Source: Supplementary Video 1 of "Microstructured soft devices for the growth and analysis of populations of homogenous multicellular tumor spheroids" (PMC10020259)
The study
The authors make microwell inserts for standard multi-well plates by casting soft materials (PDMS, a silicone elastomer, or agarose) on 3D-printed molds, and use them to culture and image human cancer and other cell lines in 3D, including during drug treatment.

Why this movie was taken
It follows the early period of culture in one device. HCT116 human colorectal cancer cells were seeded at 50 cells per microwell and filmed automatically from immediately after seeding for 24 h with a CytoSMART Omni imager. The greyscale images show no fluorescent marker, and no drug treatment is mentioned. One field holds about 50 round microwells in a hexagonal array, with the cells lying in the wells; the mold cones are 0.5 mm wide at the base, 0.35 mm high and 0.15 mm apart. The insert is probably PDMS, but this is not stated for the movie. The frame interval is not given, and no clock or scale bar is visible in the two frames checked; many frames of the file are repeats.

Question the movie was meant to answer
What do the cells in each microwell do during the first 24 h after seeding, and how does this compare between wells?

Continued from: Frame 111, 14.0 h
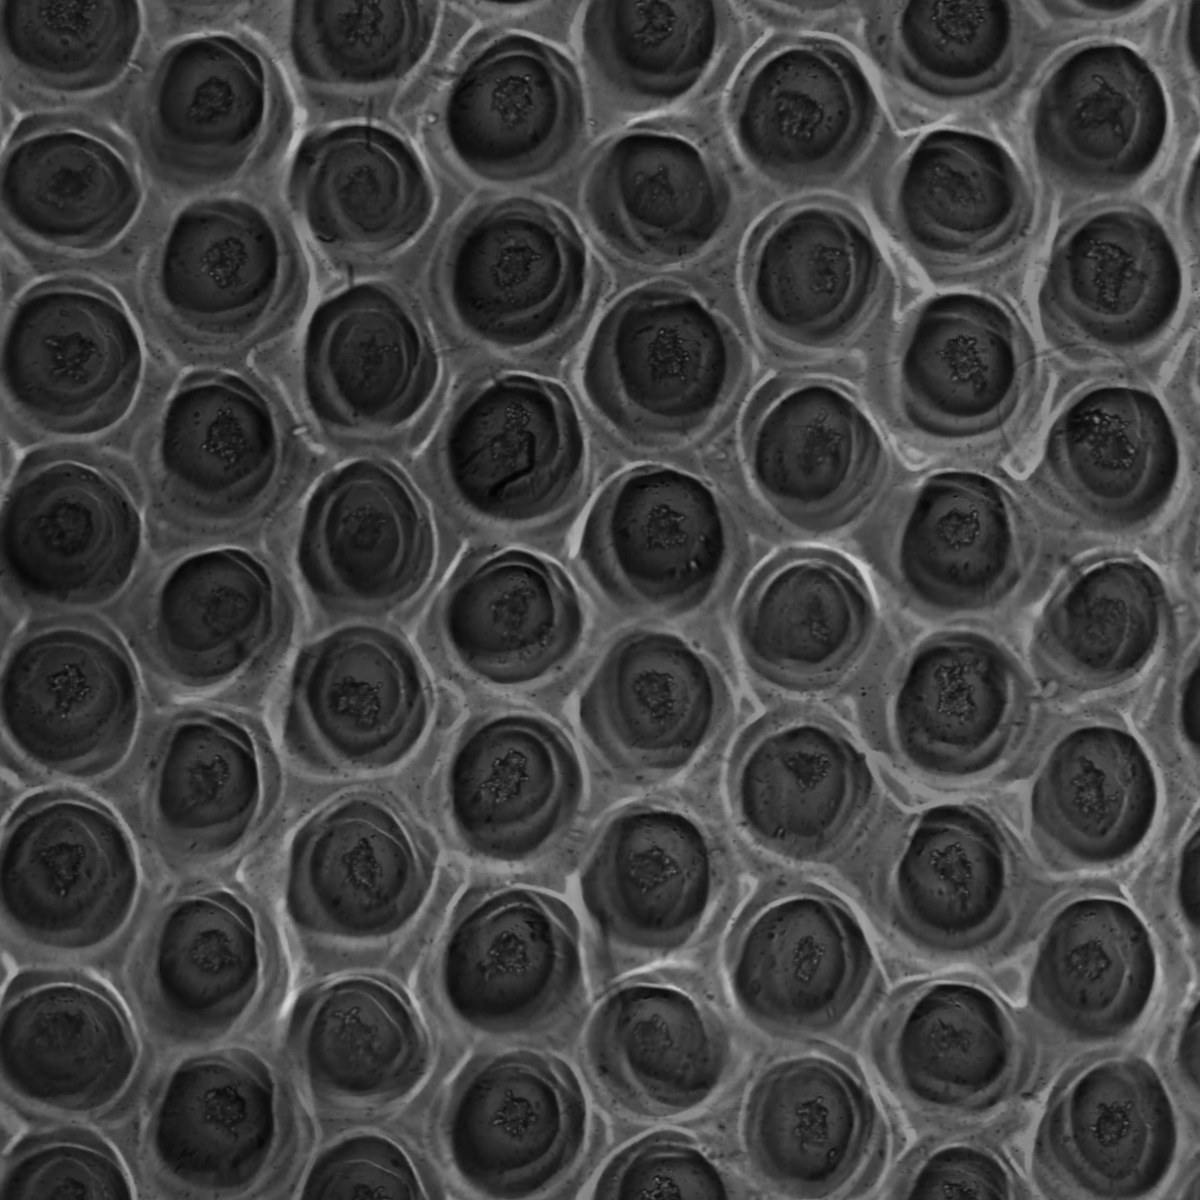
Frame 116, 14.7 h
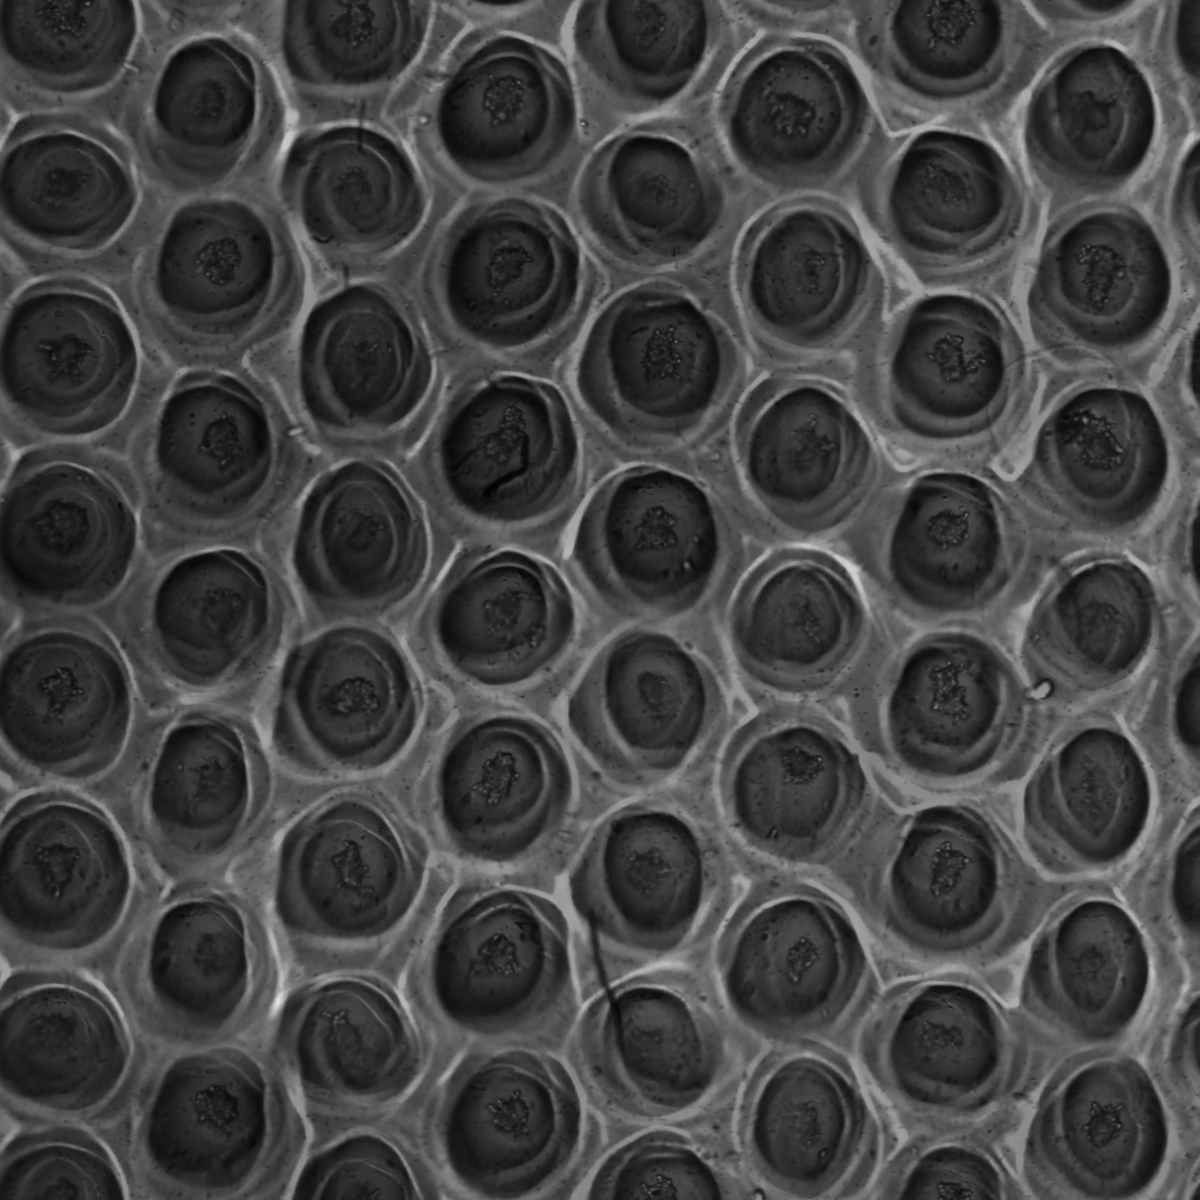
The HCT116 clusters are still cohesive but not settled: most keep their shape over these 40 minutes, while a few swing arms out to new sides. The clearest case is a cluster that trailed a short tail at 14.0 h. The tail is gone, and a thick arm now projects sideways, with a notch between it and the main body. The cells stay connected, so this looks like a linked group bending or sliding past itself rather than coming apart. In contrast, the cluster in the next well down stays a compact, nearly round patch, so neighbouring wells at the same age differ in how far they have tightened.

Uneven contacts probably explain both: where adhesion and actomyosin tension are balanced around the edge, a group holds its form; where they are not, protrusion or pulling on one side reshapes it. Several other clusters fade as their wells' outlines change, so their apparent shrinkage is probably optical. Grains remain visible even in the compact cluster.

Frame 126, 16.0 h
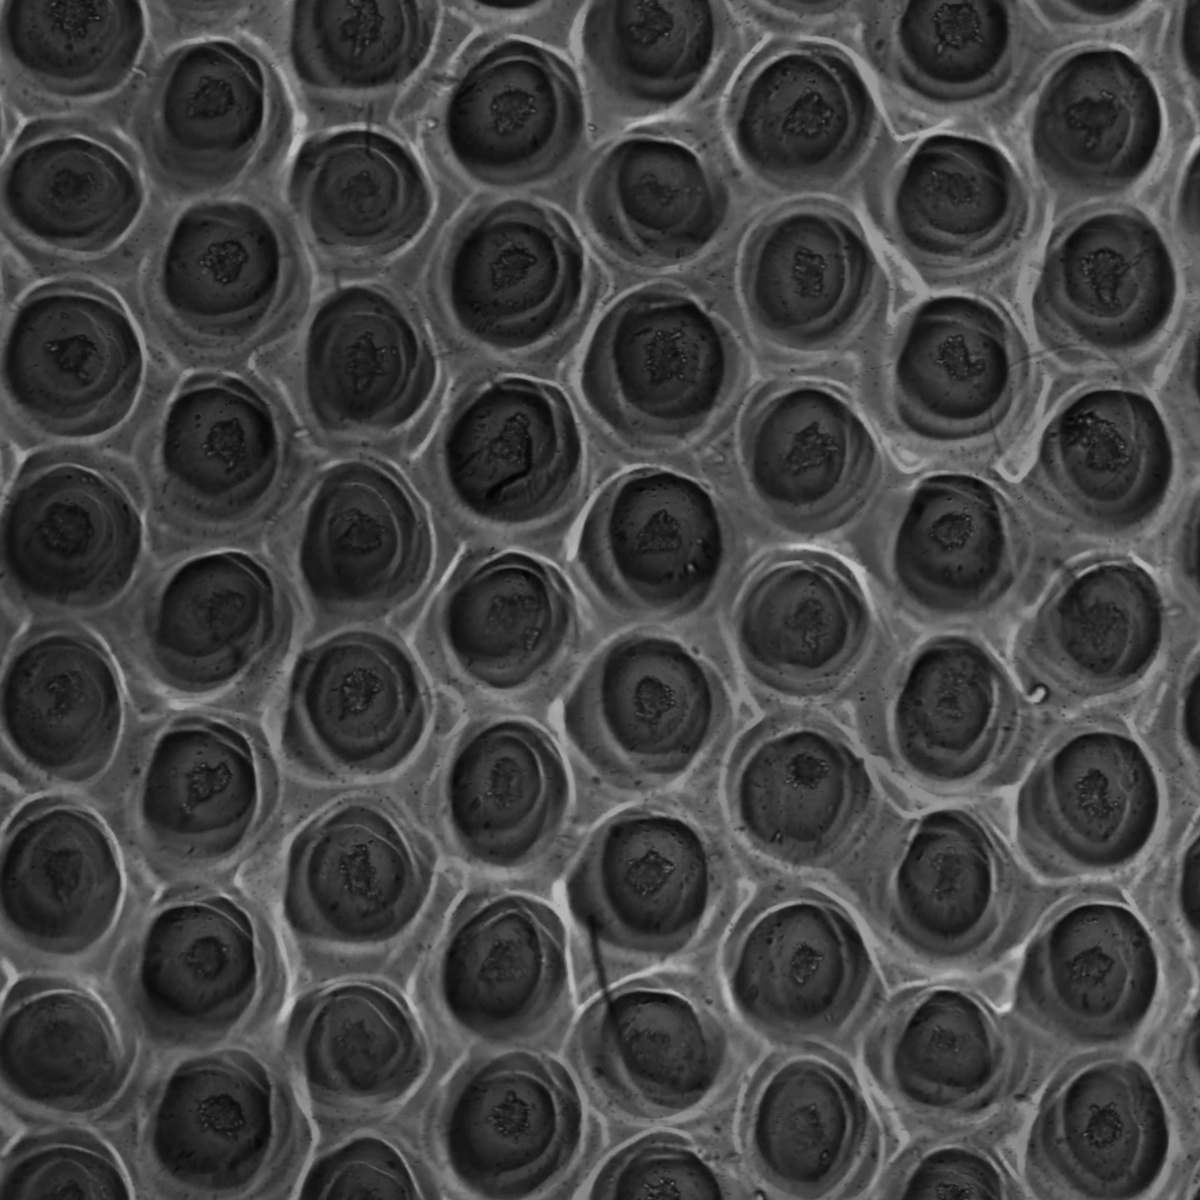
The HCT116 clusters are tightening in several wells, and this time some of the narrowing is probably real, because those wells keep nearly the same outline. One group lying off-centre, toward its well wall, draws its ragged edge into a smaller, darker, rounder mass by 16.0 h, mostly after 15.3 h. In another well below it, an upright column shortens to a diamond, then to a small block. The thick arm seen at 14.7 h now lies closer to its main body, leaving a hook with a narrower notch, while the compact cluster in the next well down holds its form.

Arms and corners that fold in without visible shedding fit cadherin contacts carrying actomyosin tension. The darkening could mean cells stacking into more layers, though focus could contribute. Other groups, including one that swings from broad to upright, reshape without clearly shrinking. Clusters that fade as their wells' outlines change cannot be judged, and lumpy borders persist, so compaction remains uneven.

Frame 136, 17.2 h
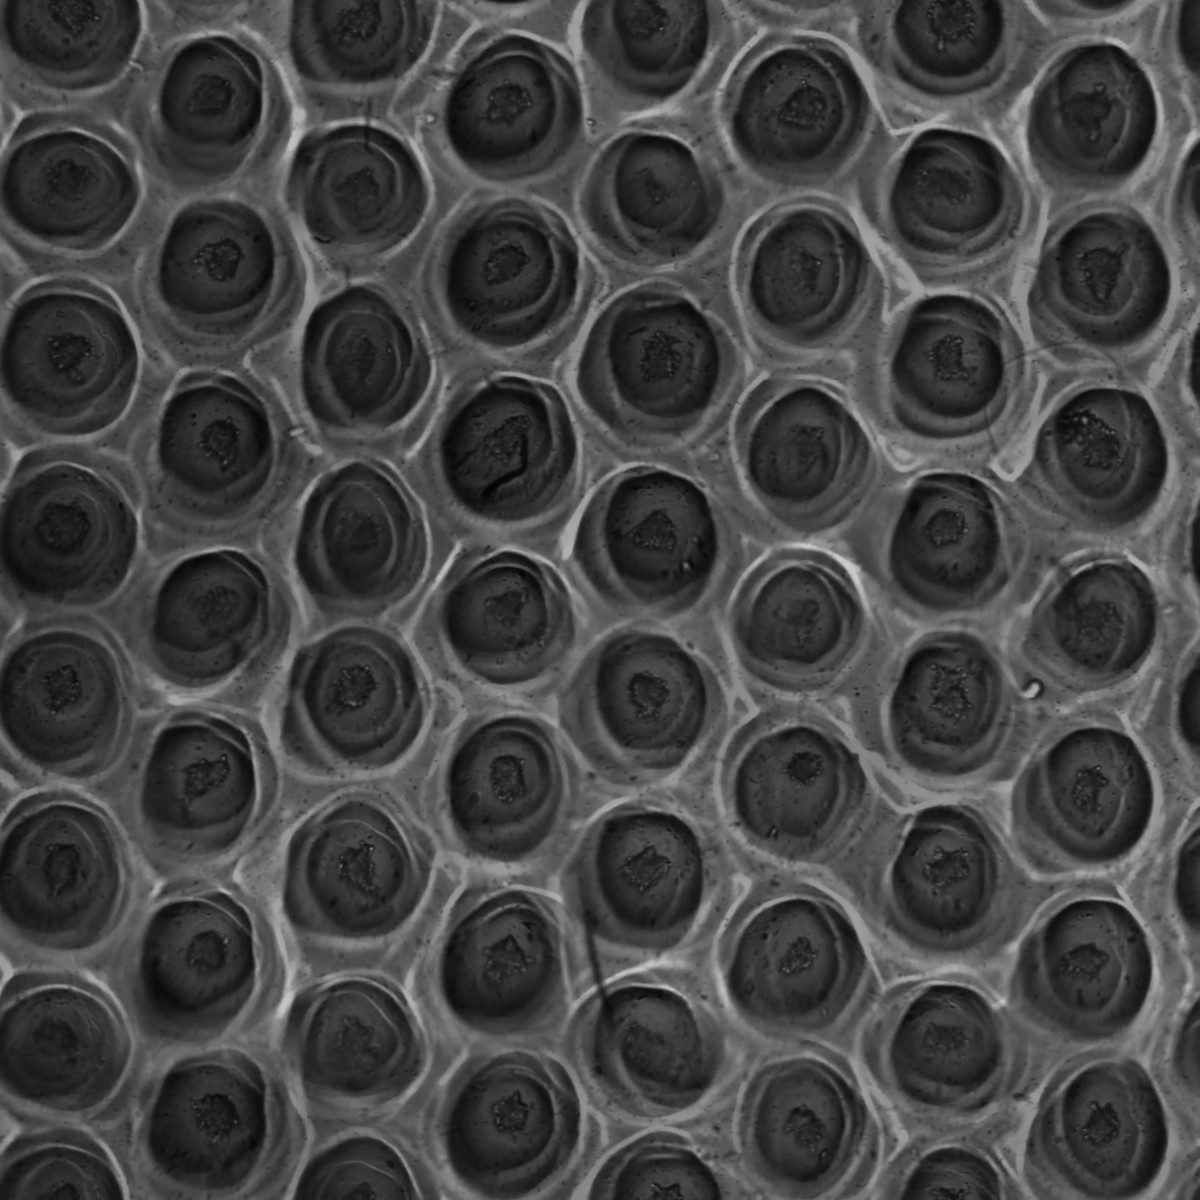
The HCT116 clusters that had tightened are mostly staying tight, so the compaction seen by 16.0 h holds in some wells, while looser groups keep changing shape. The off-centre cluster near its well wall remains a small, dark, rounded mass and perhaps draws in a little more of its fringe. The small block in the well below it stays about the same size but becomes slightly more slanted, and the compact cluster one well below the hook also persists.

Elsewhere, a group with a short trailing tail pulls most of it into a broader body by 17.2 h. The hooked group is now a block with a short foot, so its arm is being absorbed without the cells separating. Such persistence fits cadherin contacts kept under actomyosin tension, though neither is visible.

A narrow upright cluster seems to broaden crosswise, but its well outline changes as well, so part of that is probably optical. Ragged edges in many wells show that rounding remains incomplete and uneven.

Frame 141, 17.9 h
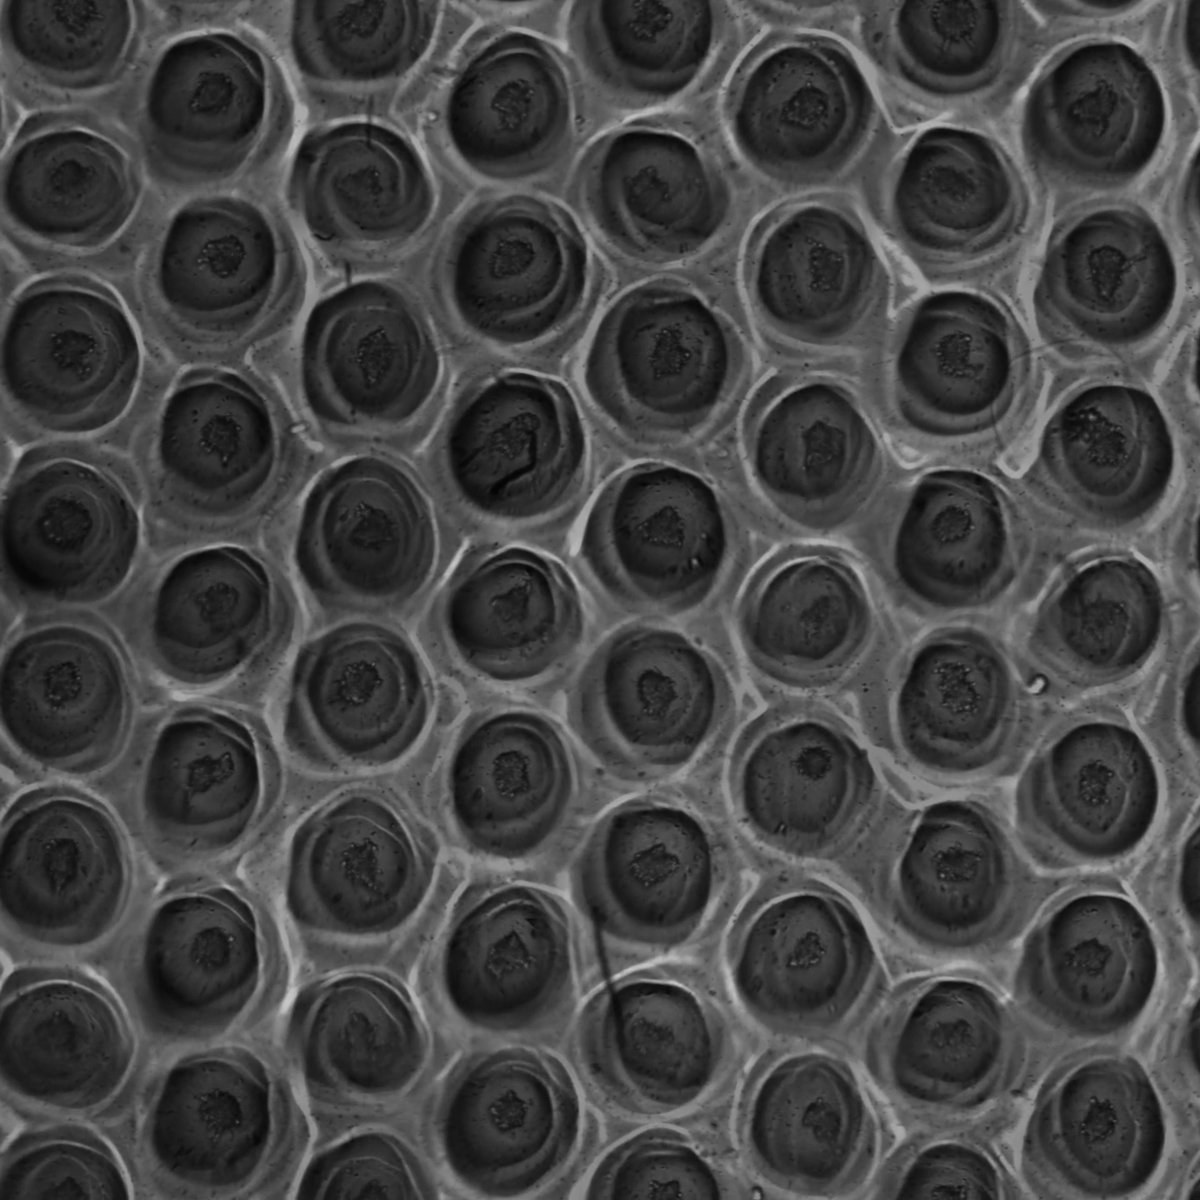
The HCT116 clusters are holding together and trimming their edges, with no array-wide step toward rounding in these 40 minutes. In a well near the middle of the array, a slanted cluster pulls in its pointed end and becomes a blunter, more compact block. Two wells below and to one side, a triangular cluster keeps its corners and size, so similar neighbours still differ in how evenly they tighten. The off-centre cluster stays small, dark and rounded, and the block formed from the hook keeps its short foot and the notch beside it.

Corners that shorten while the body persists fit edge cells drawn inward by cadherin contacts under actomyosin tension, though protrusion retraction alone could do it. The lasting triangle and foot suggest that tension has not overcome resistance to cell rearrangement, or that some cells grip the floor.

Several faint groups reappear crisp as their wells' outlines change, so their apparent gain in density is probably optical. Individual grains remain visible along many borders.

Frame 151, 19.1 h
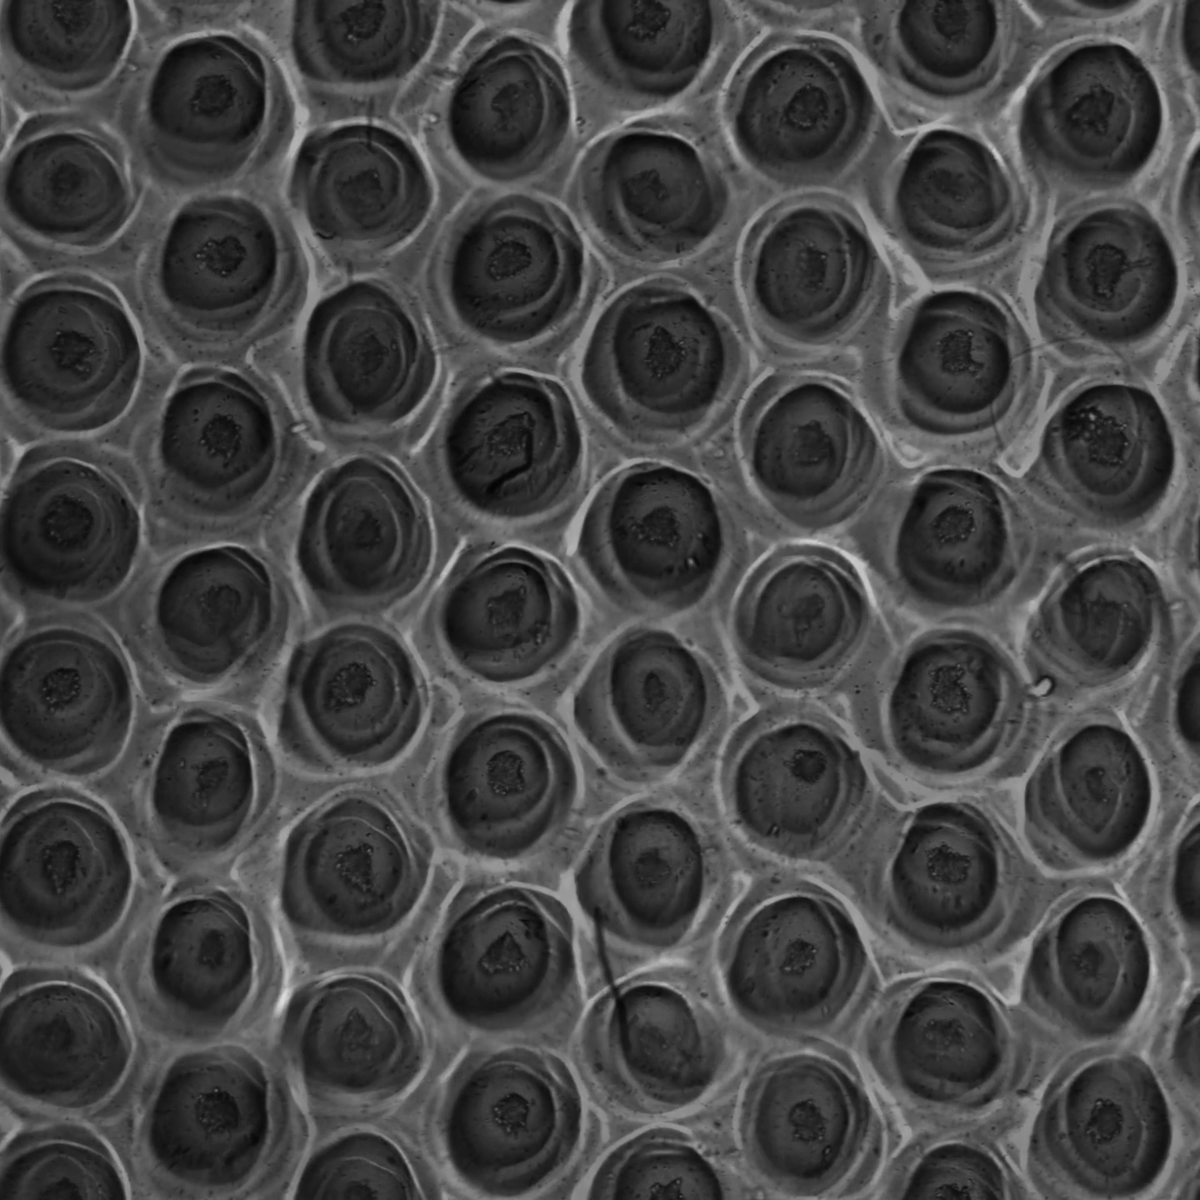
The HCT116 clusters mostly hold the cohesion they have gained, and rounding advances in only a few wells. The off-centre cluster keeps its small, dark form, and the compact group below the former hook also persists. The hooked group still has its short foot and notch. In a well diagonally below the off-centre cluster, a crosswise rectangular group shortens into an irregular block, mostly after 18.5 h, while the cluster in the well above that block narrows and keeps an indented side. Near the middle of the array, a second triangular cluster loses its sharp apex while its well outline holds, and becomes a blunter mound.

Groups that stay intact while their outlines shift slowly fit cadherin contacts strong enough to hold cells together but still allowing rearrangement under uneven actomyosin tension. A lasting notch may mark a side with few contacts, or cells gripping the floor; neither is visible. Two clusters nearer the array's edge seem to shrink sharply by 19.1 h, but they blur as their well outlines narrow, so that is probably optical. Lumpy borders show that rounding is still incomplete.

